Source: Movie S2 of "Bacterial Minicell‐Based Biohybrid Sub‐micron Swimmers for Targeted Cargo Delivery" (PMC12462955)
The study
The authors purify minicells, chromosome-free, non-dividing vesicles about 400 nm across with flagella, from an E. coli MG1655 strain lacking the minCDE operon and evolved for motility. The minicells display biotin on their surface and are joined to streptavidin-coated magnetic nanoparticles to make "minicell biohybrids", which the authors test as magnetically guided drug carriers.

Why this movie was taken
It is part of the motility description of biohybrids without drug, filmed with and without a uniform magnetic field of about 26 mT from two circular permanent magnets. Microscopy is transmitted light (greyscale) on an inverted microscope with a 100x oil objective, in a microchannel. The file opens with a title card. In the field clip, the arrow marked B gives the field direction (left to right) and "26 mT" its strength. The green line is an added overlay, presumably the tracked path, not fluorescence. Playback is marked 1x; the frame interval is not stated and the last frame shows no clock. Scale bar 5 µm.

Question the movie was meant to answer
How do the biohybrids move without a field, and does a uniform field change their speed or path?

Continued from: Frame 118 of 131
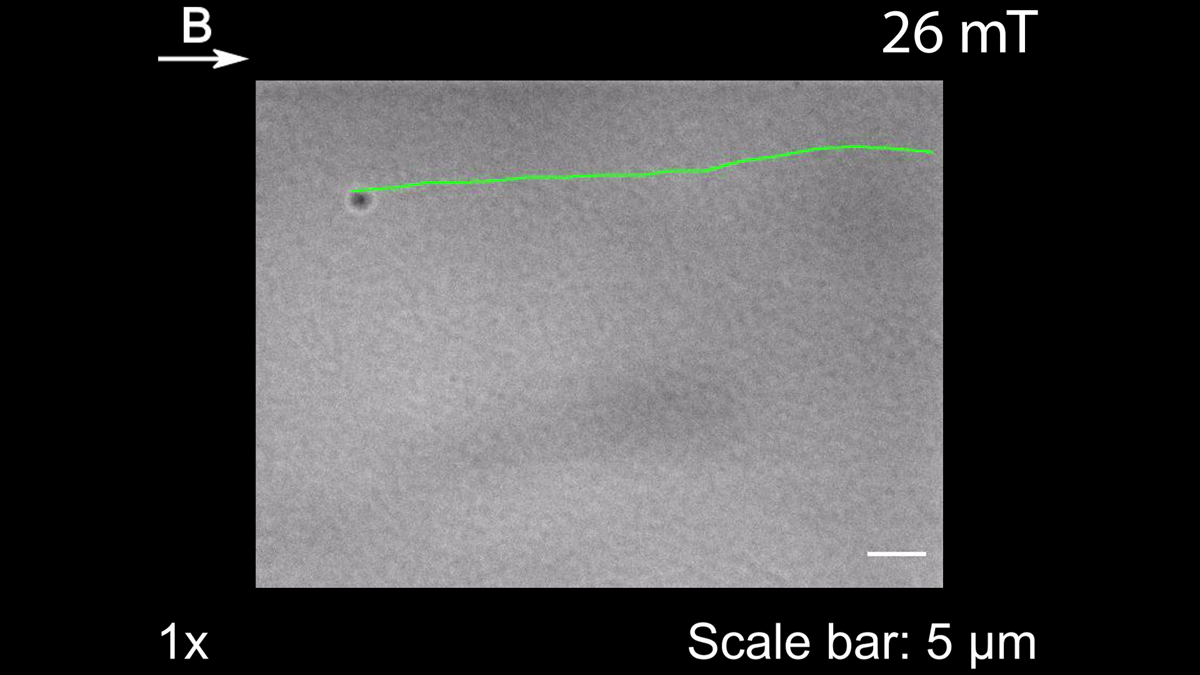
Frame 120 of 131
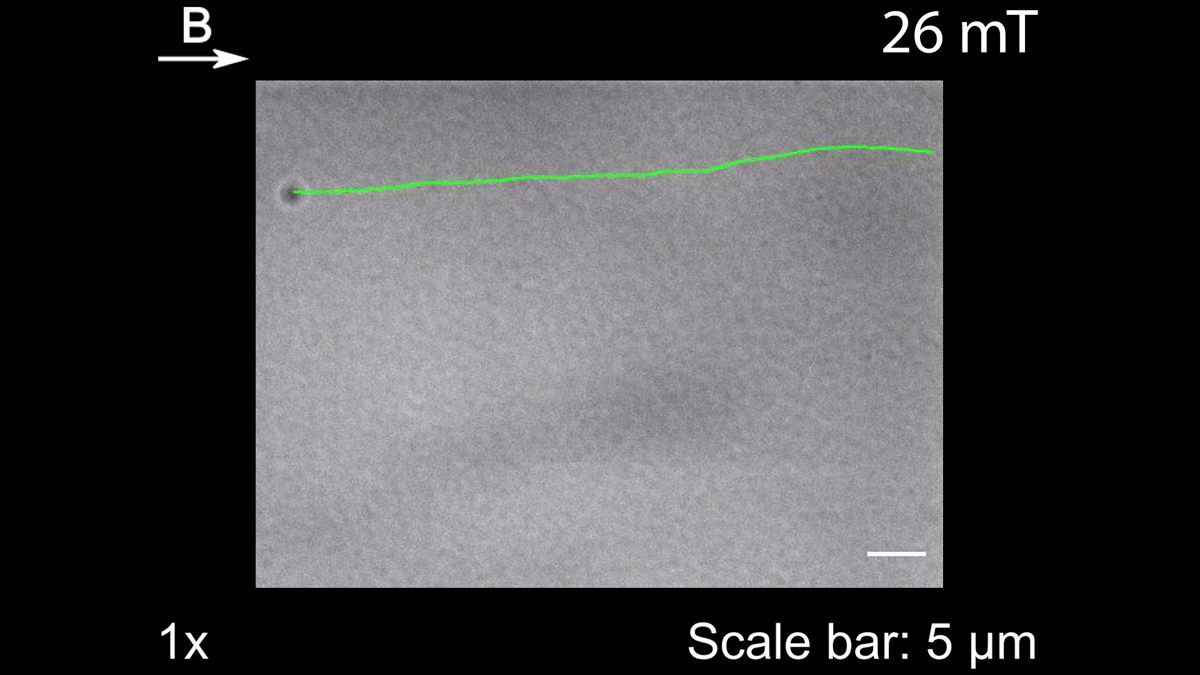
The third biohybrid keeps swimming against the arrow at an unchanged pace, so its flagella still deliver steady thrust in this direction under the field. It advances about 3 µm in each step, with no pause, and its tracked path now spans roughly 55 µm. Such even steps point to steady motor rotation and an intact propelling bundle, unlike the stops and starts of several field-free swimmers. Whether the field itself slows or speeds it cannot be told, because it is never seen with the field off.

Its body shifts only about 0.2 µm sideways in each step. Bacterial bodies often wobble as they counter-rotate against an off-centre bundle, but so small a shift shows no clear wobble; a heading held close to the axis by magnetic torque, with slight Brownian motion, is enough. Its slightly broader, paler image suggests a small change in depth.

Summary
A minicell biohybrid has two separable parts: flagellar motors, powered by inherited proton motive force, supply thrust, while attached magnetic particles let a field exert torque on the body. Without a field (frames 25–72), swimmers chose independent headings. By frame 40 one had covered about 36 µm along a clockwise arc. Another ran about 11 µm, backed up 3 µm and stopped (frames 41–55); the same individual then ran about 19 µm almost straight by frame 70. Dark clusters and several compact bodies stayed put, so flow did not drive these differing paths.

From frame 73 a different view shows a 26 mT field. Two biohybrids ran rightward: the fast one spanned about 56 µm by frame 103, while the slow one zigzagged, bent and later flattened. A third crossed about 55 µm against the arrow by frame 120. Opposing runs at similar pace suggest that flagella propel while torque probably holds an axis. No clock is shown, so times are frame numbers.

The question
Partly answered. Without a field, biohybrids swim actively in varied directions, with arcs, stalls, reversals and depth changes, though some run straight (frames 25–72). With the field, all three tracked swimmers travel along its axis, with net headings over their whole tracks within about 3–6° of it (frames 77–120). This supports alignment, but it does not impose one direction of travel.

An effect on speed is not resolved. Two field swimmers averaged about 3.1 µm per frame and the slow one 1.8. The fastest field-free swimmer averaged 2.4, with peaks of 3.5, and others 1–1.6. Frame interval, depth, individual variation and choice of tracked swimmers could explain this, and none was followed in both conditions. In other work on magnetic *E. coli* biohybrids, fields of 5–20 mT did not notably change speed (PMC9286503).

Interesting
1. Biohybrids swam both ways along the field. They may carry induced moments, or fixed moments mounted in either orientation relative to the flagella. In the authors' steering movie (S3), both tracked biohybrids follow the arrow through successive quarter turns, as a fixed moment would predict, yet an untracked one travels mostly against it. An induced axis could also follow a gradually turned field, so the cause is open. Abruptly reversing the field should make fixed-moment swimmers U-turn, while induced-moment swimmers should mostly continue.

2. The slow field swimmer zigzagged more than the two fast ones. Fewer or off-centre flagella, or a larger particle load, could reduce thrust and increase wobble; in other work, unstable motion of minicells carrying beads was put down to unbalanced geometry (PMC12203475). With three tracks, and shorter steps exaggerating turns, confidence is low. Labelling flagella and particles on individually tracked minicells, filmed faster, would test it.

3. Field-free swimmers stalled and turned, and one backed up twice, whereas the field swimmers showed no reversals. Motor switching may persist: in other work, engineered *E. coli* minicells alternate runs and tumbles and perform chemotaxis (PMC12203475). Surface snags or chance sampling are alternatives, so confidence is low to moderate. Compare *cheY*-deleted minicells, with the field switched on and off for the same individuals.

